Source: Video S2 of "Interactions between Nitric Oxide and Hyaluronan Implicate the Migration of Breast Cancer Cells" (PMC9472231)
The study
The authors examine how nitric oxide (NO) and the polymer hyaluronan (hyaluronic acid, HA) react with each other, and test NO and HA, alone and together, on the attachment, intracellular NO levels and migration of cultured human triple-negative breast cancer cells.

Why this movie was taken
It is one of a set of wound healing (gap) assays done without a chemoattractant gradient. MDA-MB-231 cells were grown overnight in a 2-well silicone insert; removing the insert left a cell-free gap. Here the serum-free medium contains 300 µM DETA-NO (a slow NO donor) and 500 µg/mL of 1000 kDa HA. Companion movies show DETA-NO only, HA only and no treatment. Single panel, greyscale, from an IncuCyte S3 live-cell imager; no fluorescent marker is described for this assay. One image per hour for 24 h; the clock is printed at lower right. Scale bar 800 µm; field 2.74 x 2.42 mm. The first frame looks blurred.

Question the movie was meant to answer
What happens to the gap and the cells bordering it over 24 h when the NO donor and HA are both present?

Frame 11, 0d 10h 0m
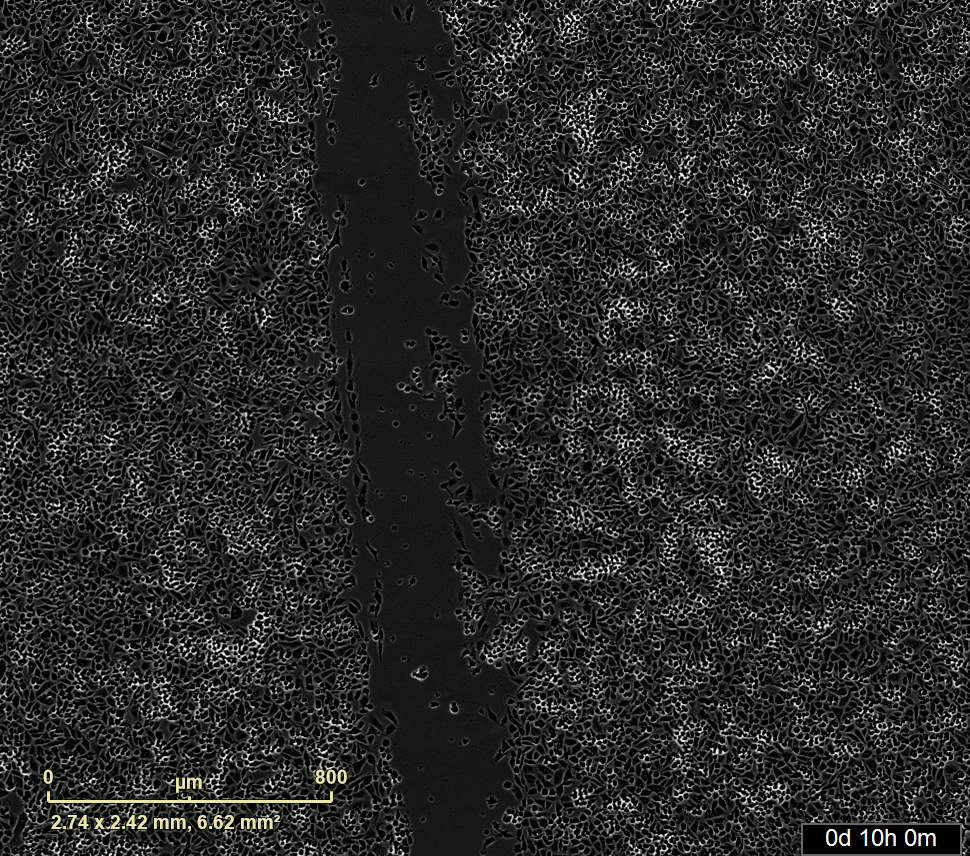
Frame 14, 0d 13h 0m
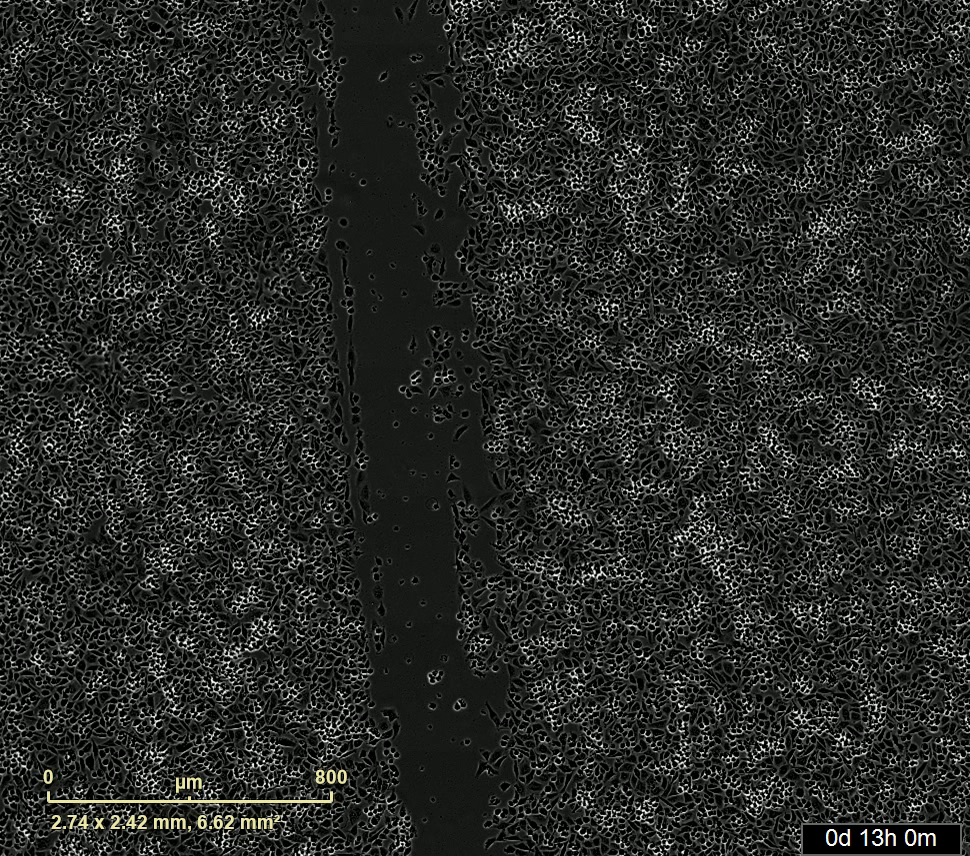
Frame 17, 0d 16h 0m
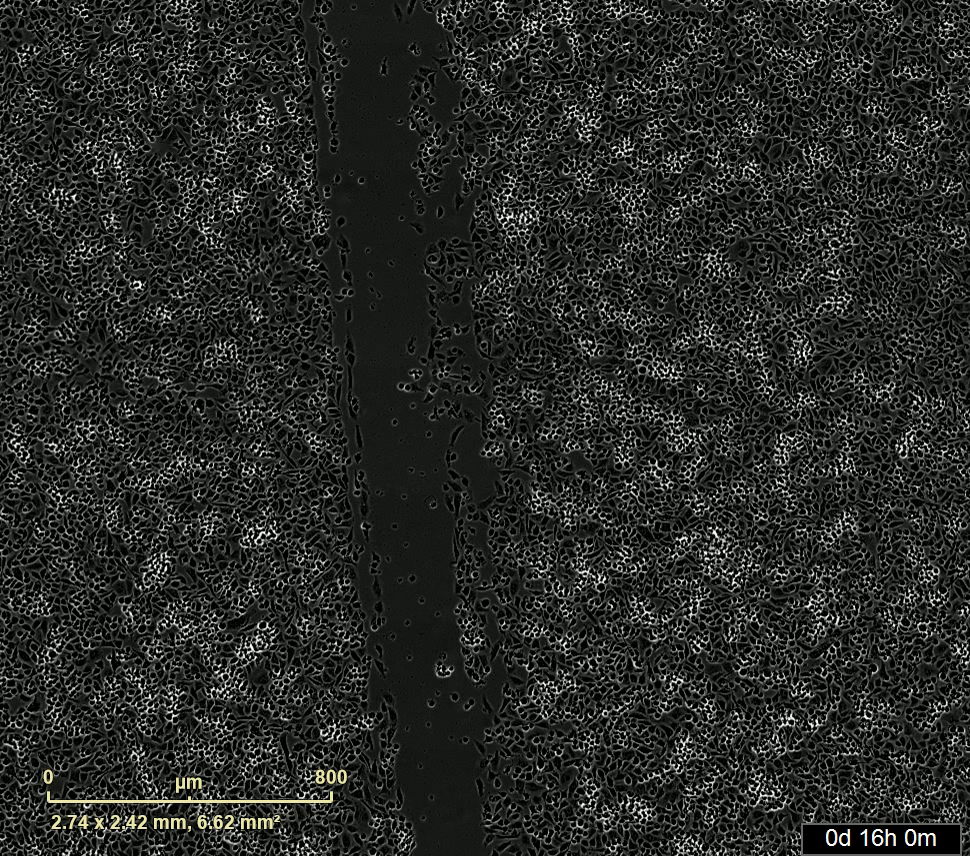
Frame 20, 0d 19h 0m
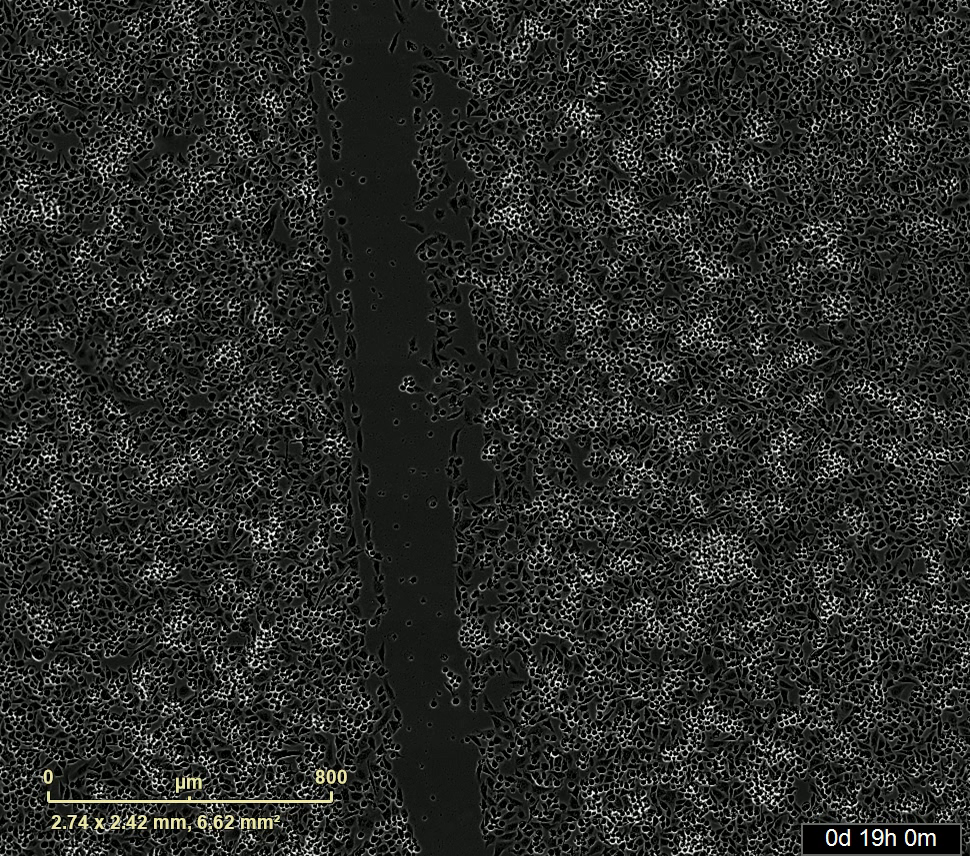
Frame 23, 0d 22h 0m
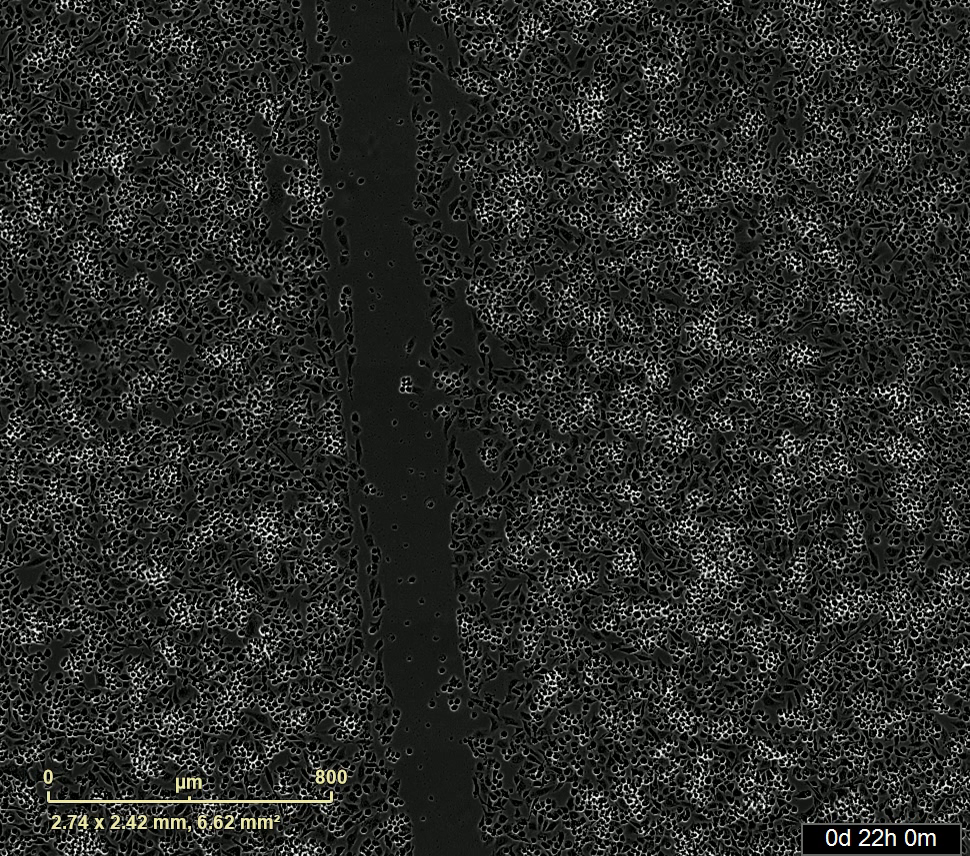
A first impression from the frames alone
Motile cells on both sides stop at two straight, parallel lines inside the original gap, leaving a lasting corridor of about 230 µm. Seen: cells spread, elongate and reshuffle up to each line, but neither line moves inward between about 16 and 24 h. The files sit partly detached from their sheet, so cells collect at the line instead of being held back by neighbours. Islands opposite gain and lose cells behind an equally straight edge. Loosely connected mesenchymal cells would be expected to make ragged borders, as in the DETA-NO-only well. Inference: a substrate boundary, such as an insert residue or the edge of deposited matrix or serum protein, guides and stops cells. Because NO-only cells cross, the boundary may be a threshold barrier that NO overcomes and HA restores, not an absolute block. Adsorbed HA or weak outward polarity are alternatives.

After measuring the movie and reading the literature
Cancer cells stop at straight lines in gap
In a gap-closing test, breast cancer cells in the two wells given hyaluronan, one with and one without a nitric oxide donor, moved part-way in from both sides and then held for hours at nearly straight lines; a hard-to-grip strip of plastic left by the silicone insert is the likeliest but untested cause.

The reader saw cells on both sides of a gap, treated with a nitric oxide donor and hyaluronan (HA), stop at two straight lines and leave a corridor. That is in the pixels. After correcting a plate shift at 6-8 h, the right front advanced 31 um by 8-10 h, 102 um by 14-16 h and 116 um by 22-24 h; the left moved only about 28 um, against an error of 10-15 um. From about 15 to 23 h the medians moved 3 and 6 um, though about a fifth of rows filled in by more than 30 um. The lines tilt 5.5 and 5.8 degrees and bound 195-203 um, less than the reader's 230 um.

Both edges hold in 2 of 2 wells with HA. The HA-only well is cleaner, but its corridor tapers from 209 to 116 um. With DETA-NO alone, 1 of 2 edges holds while the other turns ragged and bridges form. Untreated cells stay at their margin and cannot test the line. Neither HCC1806 movie opened shows it.

The cause is untested. No surface was stained, and each condition has one movie. A substrate border is favoured, at about even odds, because fronts arriving hours apart stack on the same line. The Methods allow it: cells sat in serum inside silicone inserts, then were washed and kept serum-free.

The disturbance at 6-8 h gave an unplanned adhesion test, with mixed results. Objects in the future corridor were kept less often than those between margin and future line: 6/26 against 10/17, and 5/25 against 6/8 with HA alone. But a middle-against-side split that ignores the lines shows little in HA only (6/21 against 5/14), wells without two-sided lines lean the same way, and debris was lost too. Later, corridor objects in the main movie stayed put (for example 31/31), and some spread cells sit in gaps without HA. The strip is at most less adhesive.

The reader's further claim, that NO overcomes the barrier and HA restores it, is not supported: HA alone also halts cells, and one NO-only front stalls.

Figure 12A shows the corridor without comment; the text reports closure. Its roughly 80% for HA only contrasts with about 45% in the movie from a 1 h baseline. Figures 13 and S18 were not viewed. The nearest opened paper warns of silicone barrier remnants but also finds a coating intact under its barrier. What remains new is a description, most useful as a caution about the assay.

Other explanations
1. HA settles on gap plastic and stops cells (about 20%). For: two-sided lines occur in 2 of 2 HA wells and in neither MDA well without HA. Against: gap-centre objects were lost in all four wells; one DETA-NO edge also holds; a uniform coat gives no line inside the open margin. A mixed form, HA settling where serum protein is absent, is open. Untested.

2. Fronts lose drive and straightness is incidental (about 15%). For: serum-free medium, no gradient, untreated cells barely move. Against: fronts arriving hours apart line up, and recesses fill up to the line.

3. Scratch or ridge in the plastic (about 10%). No refractile line seen by eye; a faint one is not excluded.

4. Stage, focus or repeated-frame artefact (about 5%). Lines hold relative to gap debris and frames 2-25 differ from one another; residual error is about 10-15 um.

5. NO overcomes the barrier and HA restores it (the reader's addition; not separable). For: the DETA-NO right front moved a median 59 um from 15 to 23 h, 67% of measured rows >30 um. Against: its left front moved -6 um with 0% >30 um, though bridged rows are missing from this count; HA without NO donor also halts cells; one well each.

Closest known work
Nearest opened: PMC5739469, silicone-rubber barriers for exclusion-zone assays. It warns that barrier remnants can interfere with migration, found that one rubber left pieces on the dish, and found fibronectin in the gap speeds migration. It also shows that fibronectin under the chosen rubber survived removal, so silicone contact need not spoil a surface. Different: Müller cells, coating laid before the barrier, and no straight halt lines or HA/NO in the passages read.

PMC9138674 (opened): electric-fence gaps; keratinocytes migrate faster on collagen and slower on poly-lysine than on uncoated electrodes. Same: gap substrate sets closure. Different: no halt line, other cells.

PMC6747784 (not opened, abstract opening only): half-coated barrier wound assay.

PMC5154238: not available.

Left as new: only the description of two-sided straight arrest lines inside an insert gap in two HA wells. None found in 8 searches of titles and abstracts, which is limited.

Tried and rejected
Unregistered line fits (plate shift at 6-8 h). Raw margin fits at 1 h (clumps; a trimmed fit was used). DETA-NO final line fits where the gap has bridged. Spread/round classification: strips against corridor gave 16/87 against 19/186 spread at frames 2-7 and 13/38 against 6/150 at frames 8-13 in the main movie, but the reverse at frames 2-7 in HA only (5/59 against 31/151), so it is not used. Corridor weakness peculiar to HA: rejected, loss in all four wells. Fixed-width insert footprint: rejected, widths and tapers differ. Staining, track turning, replicates, Figure 13 and Figure S18 could not be checked with the calls left.

